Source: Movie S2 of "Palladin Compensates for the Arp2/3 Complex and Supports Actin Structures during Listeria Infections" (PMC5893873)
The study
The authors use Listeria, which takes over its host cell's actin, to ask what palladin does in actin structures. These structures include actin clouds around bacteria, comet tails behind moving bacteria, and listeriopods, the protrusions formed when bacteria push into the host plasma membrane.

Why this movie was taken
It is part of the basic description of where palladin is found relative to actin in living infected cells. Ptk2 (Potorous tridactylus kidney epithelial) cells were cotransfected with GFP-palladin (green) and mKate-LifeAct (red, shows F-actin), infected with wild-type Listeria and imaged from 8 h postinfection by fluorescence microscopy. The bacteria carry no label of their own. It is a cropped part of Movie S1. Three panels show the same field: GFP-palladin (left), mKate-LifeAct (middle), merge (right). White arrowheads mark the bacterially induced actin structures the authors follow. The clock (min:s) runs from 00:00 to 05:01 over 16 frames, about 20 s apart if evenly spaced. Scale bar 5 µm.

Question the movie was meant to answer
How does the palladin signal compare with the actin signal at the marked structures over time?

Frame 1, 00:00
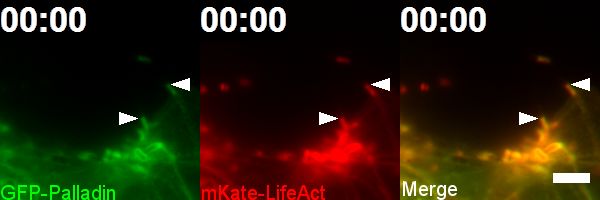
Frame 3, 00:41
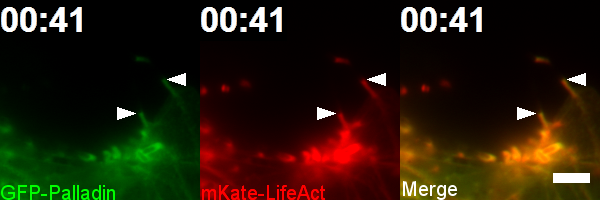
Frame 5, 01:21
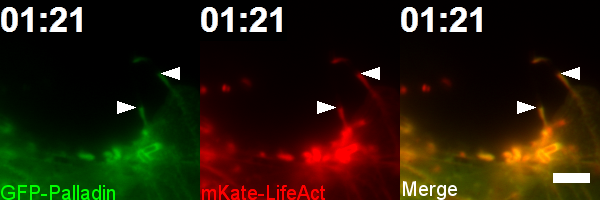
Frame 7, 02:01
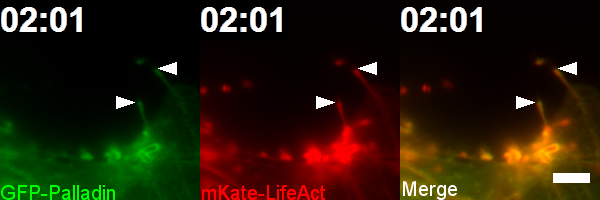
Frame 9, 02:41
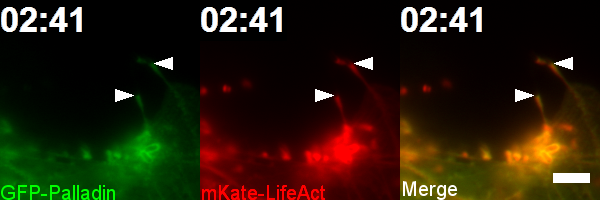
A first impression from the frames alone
An actin arm keeps growing after most of its palladin has gone. At frames 1-2 this arm contains both palladin and F-actin. By frames 4-5 palladin is barely visible while F-actin persists, and the arm lengthens to about frame 9, reading red-orange in the merge. The inner marked structure, about a micrometre away, stays palladin-rich over the same frames, so imaging drift or photobleaching cannot explain the difference. This may mean palladin is lost from some growing bacterial actin, or that palladin is needed to start but not to continue elongation. The bacterium could also have entered a membrane or a neighbouring cell where donor GFP-palladin cannot be replenished. LifeAct blur from the bright cluster could exaggerate the persistence.

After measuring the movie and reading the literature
One actin arm loses some of its palladin
One slowly moving, probably Listeria-driven actin arm loses roughly a third of its palladin relative to actin within a minute, beyond the dip seen next to it, and then moves on with a low level; the paper already reports palladin shedding when bacteria push into the cell membrane.

When Listeria leaves the cytosol, its actin tail pushes the host membrane into a finger, the listeriopod. The source paper says palladin, which decorates clouds and tails, is shed at this step. The first reader noticed palladin fading on an arm the authors did not mark.

What cannot be tested comes first. Bacteria and membrane are unlabelled and there is no z-stack, so that this arm is bacterial, that it is a protrusion, and why palladin falls are all inferred. The count is one arm in one recording.

The arm is real. It is a short bright actin body moving about 2 um in 200 s with a faint neck, rather than an arm lengthening from a fixed base. LifeAct on it stays steady while palladin/LifeAct falls from 0.29 to 0.13 in the first minute, then holds at 0.14-0.21. The marked inner structure dips too. Regression with a free background gives 0.56-0.60 of the starting ratio for the arm against 0.86-0.87 for the inner one, a 30-35% specific fall in frames 3-5. The early difference survives 18 choices of background, offset and threshold. The later one is 9-31%, and vanishes in some settings if green is shifted by one pixel. So 'most' is too strong, and the reader's statement that drift cannot explain the difference holds only early on. The loss is also not monotonic: palladin rises again at frame 8.

The simplest account is the paper's. Text and legend report shedding, and Fig. 1A shows a listeriopod nearly free of endogenous palladin. The arm's speed, 0.6 um/min, is nearer the marked protrusions (1.1 and 1.5) than HeLa cytosolic tails (7-8). Against it, the palladin retained at the front that the authors describe is not resolved here: green and red peaks coincide. The inner marked structure loses only about 15-20% by ratio. The strongest rival is overlap, in which early palladin belongs to a base or edge arc; at frame 4 the green peak trails the red, though at frames 1-3 they coincide.

There is no independent repeat. S1 is the same recording. An automatic search of S1 and S6 found as few falls as chance rises would suggest, and missed this arm, so its silence means nothing.

All four figures were opened; none plots this. The idea that palladin starts but does not sustain elongation is untested.

Verdict: partly confirmed, phenomenon already in the source paper, low interest.

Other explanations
1. Overlap of two structures (25%): early palladin belongs to a base or cell-edge arc which the actin body leaves. For: green at x 150-158 does not travel with red at f1-4, and at f4 its peak trails the red by 2 px; base ratio stays about 0.3. Against: at f1-3 green and red peaks coincide within 1 px, and green is 2-3 times stronger than the arc at f1-2.
2. Entry into or under a neighbour, with poor donor palladin resupply (10%): LifeAct-only dots show low-GFP actin nearby; untested.
3. Focus, colour-dependent depth, channel offset or green gain (12%): gives a shared dip and can remove the late excess at a -1 px offset; does not remove the f3-5 excess. Depth needs z-stacks.
4. Palladin needed to start but not continue elongation (3%): no perturbation, and palladin remains.

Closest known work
PMC5893873 (source; opened) is nearest: same movie, same phenomenon, described qualitatively for marked structures. Left as new: only a measured partial fall on one unmarked arm, and the note that the marked inner structure changes little by ratio.
PMC3728924 (review; passages opened): ezrin in protrusion tails but not cell-body tails; the same idea of tail composition changing, another protein.
PMC8593688 (passages opened): mDia1 and alpha-actinins at recipient-side invaginations; palladin seen only in a citation of the source.
Abstract only: PMC3930863, PMC12421892.

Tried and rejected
My own earlier reading that a palladin spot is kept at the front of the arm: withdrawn, peaks coincide within 1 px from f5. 'About 45%' arm-specific loss: narrowed to 30-35% early, 9-31% late. Second low-palladin body as a repeat: rejected, its late/early ratio runs from 0.16 to 1.75 with settings. Automatic search for repeats: uninformative, missed the arm. Gain change as full cause of the early fall and LifeAct cross-talk as source of residual palladin: rejected. Static low-ratio counts in S3/S4/S6: not used.

